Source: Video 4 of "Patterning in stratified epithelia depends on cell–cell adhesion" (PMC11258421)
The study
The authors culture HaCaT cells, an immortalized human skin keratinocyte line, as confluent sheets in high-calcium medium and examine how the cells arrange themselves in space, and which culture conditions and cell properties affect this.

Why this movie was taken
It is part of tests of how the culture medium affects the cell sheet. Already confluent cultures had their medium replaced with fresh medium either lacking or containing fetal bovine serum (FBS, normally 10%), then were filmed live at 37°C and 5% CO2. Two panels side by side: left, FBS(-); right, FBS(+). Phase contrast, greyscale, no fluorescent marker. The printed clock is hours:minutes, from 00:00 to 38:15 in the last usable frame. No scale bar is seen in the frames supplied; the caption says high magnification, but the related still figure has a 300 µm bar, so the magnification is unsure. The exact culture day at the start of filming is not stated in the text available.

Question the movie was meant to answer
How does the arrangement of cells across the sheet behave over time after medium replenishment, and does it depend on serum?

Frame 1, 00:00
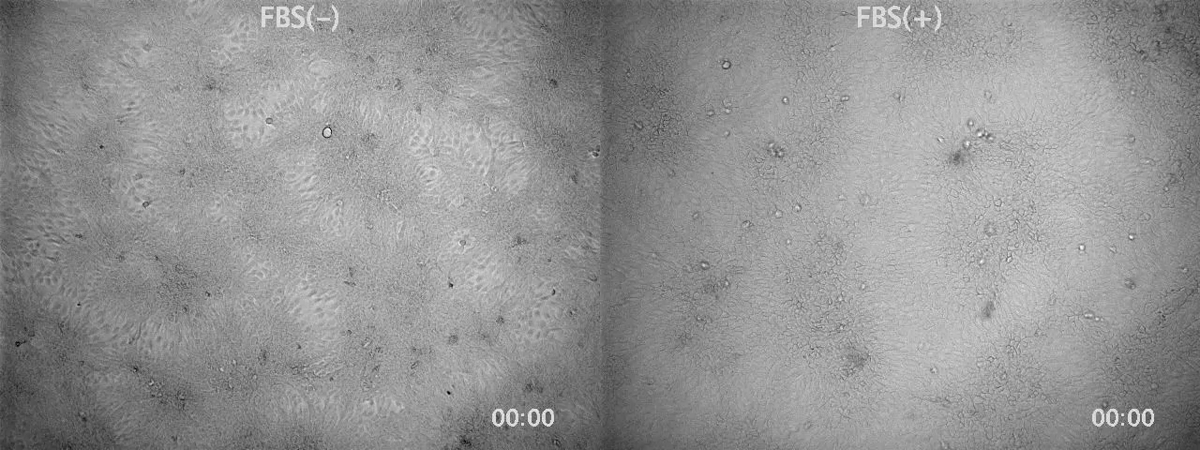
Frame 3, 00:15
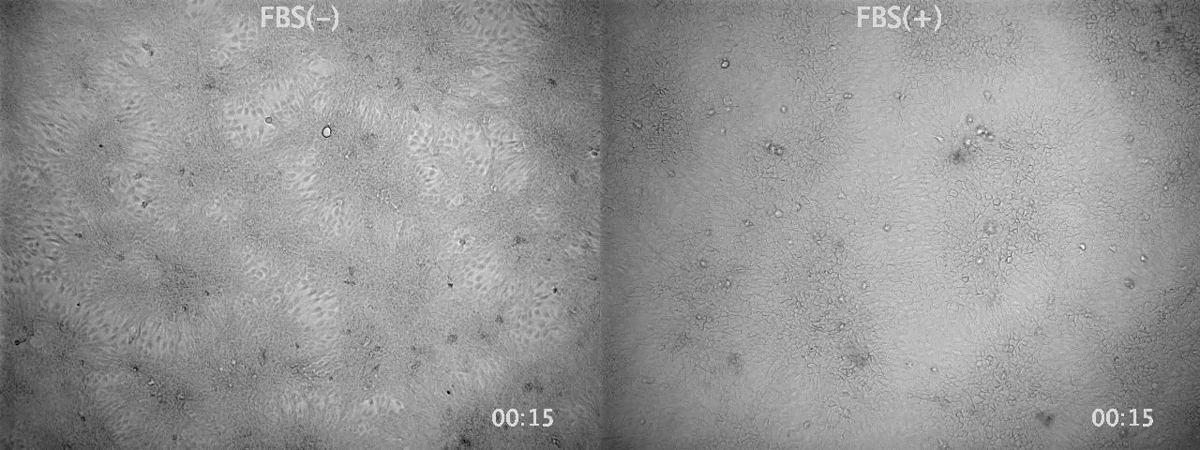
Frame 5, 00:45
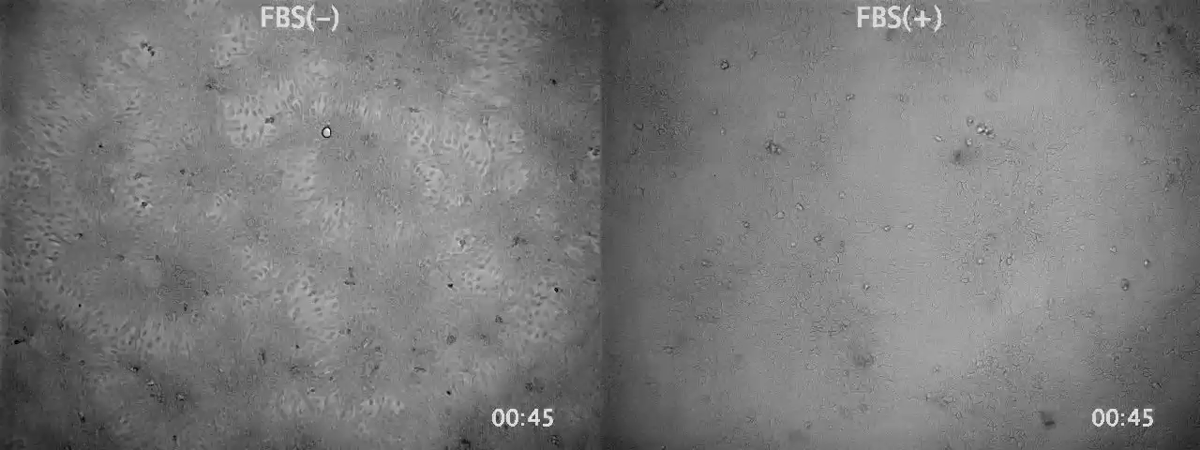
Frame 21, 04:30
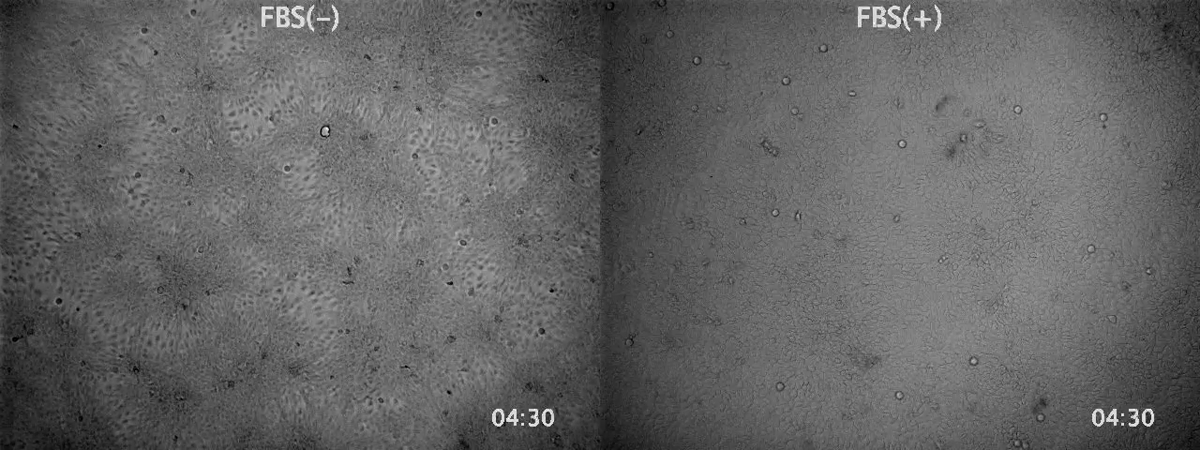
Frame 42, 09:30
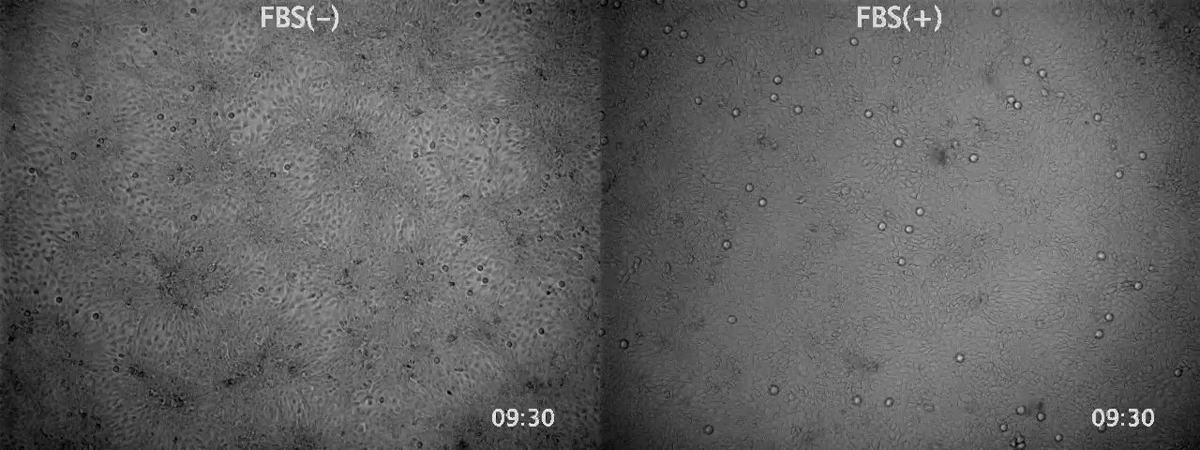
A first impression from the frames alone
The serum-fed sheet evens out, then rebuilds its dense/sparse mosaic largely at the original sites, as if it remembers them. Seen: crowded patches at 00:00 fade into a nearly even cobblestone by 09:30-14:15. Compact and broad-cell patches then return from 15:00-18:45 and persist to 38:15, mostly where they began. From the notes' motion estimates: cells moved up to about one cell width in five hours during the even phase, and flow turned weakly inward around 14:15, before the strongest focus drift. Known: cohesive epithelia can flow when stimulated and arrest when motility falls. Inference: something survives levelling. It could be residual density, since displacements are much smaller than a patch, or deposited matrix, contractile or stratified spots, or cell-state differences. The simplest explanation is incomplete mixing, so the same cells draw back elastically. That would differ from a substrate memory.

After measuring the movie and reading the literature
Fed skin-cell sheet slackens, then re-gathers in place
In both serum-fed skin-cell fields filmed for 38 hours, crowded patches spread for about eight hours and then crowding returned mostly at the same places, although whether the same cells return is not settled.

A starved keratinocyte sheet gathers into crowded and sparse patches. The paper reports that fresh serum blurs this mosaic and that it later re-forms. Do the patches return to their old places?

First the gaps: nuclei were not counted, a texture measure of cell size failed to validate, and no movie tests mechanism. Crowding is read from darkness and from tissue flow.

In 2 of 2 serum-fed fields followed to 38 h, crowding returns mostly where it was. Darkness maps at start and end correlate at 0.64 in FBS(+), against at most 0.20 in shifted controls, and at 0.86 in V2. Close-ups show the compact patch spreading and tightening again.

Flow agrees. Over roughly the first eight hours the crowded quartile expanded by about 18% and the sparse quartile shrank by about 14%; in the last 19 h the signs reversed. Early and late strain are anticorrelated, -0.55 here and -0.79 in V2, but 0.00 in the one serum-free field, which hardly moved. The strain difference rose to 0.37 and fell to 0.06 here, and from 0.28 to 0.02 in V2. V3 shows spreading that stalls near 11-12 h, then ends.

The first reading needs two corrections. The sheet is never fully level: about half the darkness contrast remains at 09:30. Inward flow starts at about 9-10 h, before the focus jump, although in V2 it is brief and most of the return comes after 19 h.

The likeliest explanation is ordinary: incomplete mixing. Tissue moved about one cell width, far less than a patch. A cohesive sheet that loosens and re-tightens would rebuild the mosaic, in line with known HaCaT behaviour on leaving quiescence. Contractile force and serum depletion are inferences.

Some measurements pull the other way. Positions do not fully return, 42% of crowded tracers in FBS(+) end elsewhere, and following tissue predicts the final map no better than fixed place. So same cells and same places are not separated. The starting map also predicts the end beyond the mid-phase maps (partial r 0.20 and 0.58), which leaves room for a cell-state or matrix record, or simply for noisy mid-phase maps.

The paper's circled figures let a reader see many patches recur in place; the text read does not say so or measure it, and its model starts uniform. What is added is a quantified reversible strain at retained sites in two fields: modest, and a caution that re-formation after feeding is not patterning from scratch. Tracking nuclei through 40 h, or reseeding on stripped matrix, would decide the rest.

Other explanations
1. New pattern from noise, as in the paper's uniform-start model (<3% as sole cause): predicts chance overlap; contradicted by shift nulls in 2 of 2 fields and strain reversal.

2. Fixed optics, plate marks or debris (about 5%): cross-movie correlations are low, debris masking changes little, flow reverses only with serum. A small static share is possible (0.15-0.24).

3. Focus/contrast artefact (about 5%): contrast changes after frame 66, but inward flow starts near frame 40 and the return also appears within 85-162 alone. Against: flow across the jump frames could not be measured.

4. Record beyond residual density - cell state, stratified or contractile spots, or matrix (about 20%): for, frame 1 predicts the end beyond maps at 42, 55 and 63 (partial r 0.20 FBS(+), 0.58 V2) and place predicts as well as tissue; against, the mid maps are noisy proxies and tissue moves less than a patch, so residual density could suffice.

5. Local division, loss or extrusion: not measured, so not excluded as a contributor.

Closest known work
Nearest opened: PMC11258421 (source): same fade and re-formation, with figures from which site recurrence can be seen. Left as new: the quantified same-site overlap and the reversal of strain there, in 2 fields.

PMC9371707 (opened in passages): HaCaT sheets leaving quiescence on serum move through amplified pre-existing contractile sites with limited neighbour exchange; basal actin foci vanish within 3 h, displacement starts at 5-8 h. Same line and cohesive flow. Differs: net flow to the well centre; no multi-patch mosaic or return in the passages read.

PMC6131553 (opened in passages): serum-restimulated HaCaT collective migration; no site return in the passages read.

PMC8257581 (abstract listing only): single cells guided by spatial memory of their path; bears on the matrix rival only.

PMC13494834 (abstract listing only): mechanical memory of confinement pressure; different phenomenon.

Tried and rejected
Texture-scale maps as a cell-size proxy: dominated by debris and focus, did not validate. Flow over 3-162 with jump frames included: net divergence still correlates weakly with frame 1 (0.21 FBS(+), 0.18 V2), i.e. recovery is incomplete, and frames 68-100 in FBS(+) showed none (-0.06); repeated with jump frames zeroed. In FBS(+), the sign of the inward flow is weak at frame 75. FBS(-) showed slight early expansion of dense sites (+0.011 vs -0.027), about a tenth of the fed effect. Lower-right corner excluded (floating fibre). Same cells versus same places: tested by tracers, unresolved. Substrate memory: untestable here. Literature searches for same-site re-formation found no direct precedent.

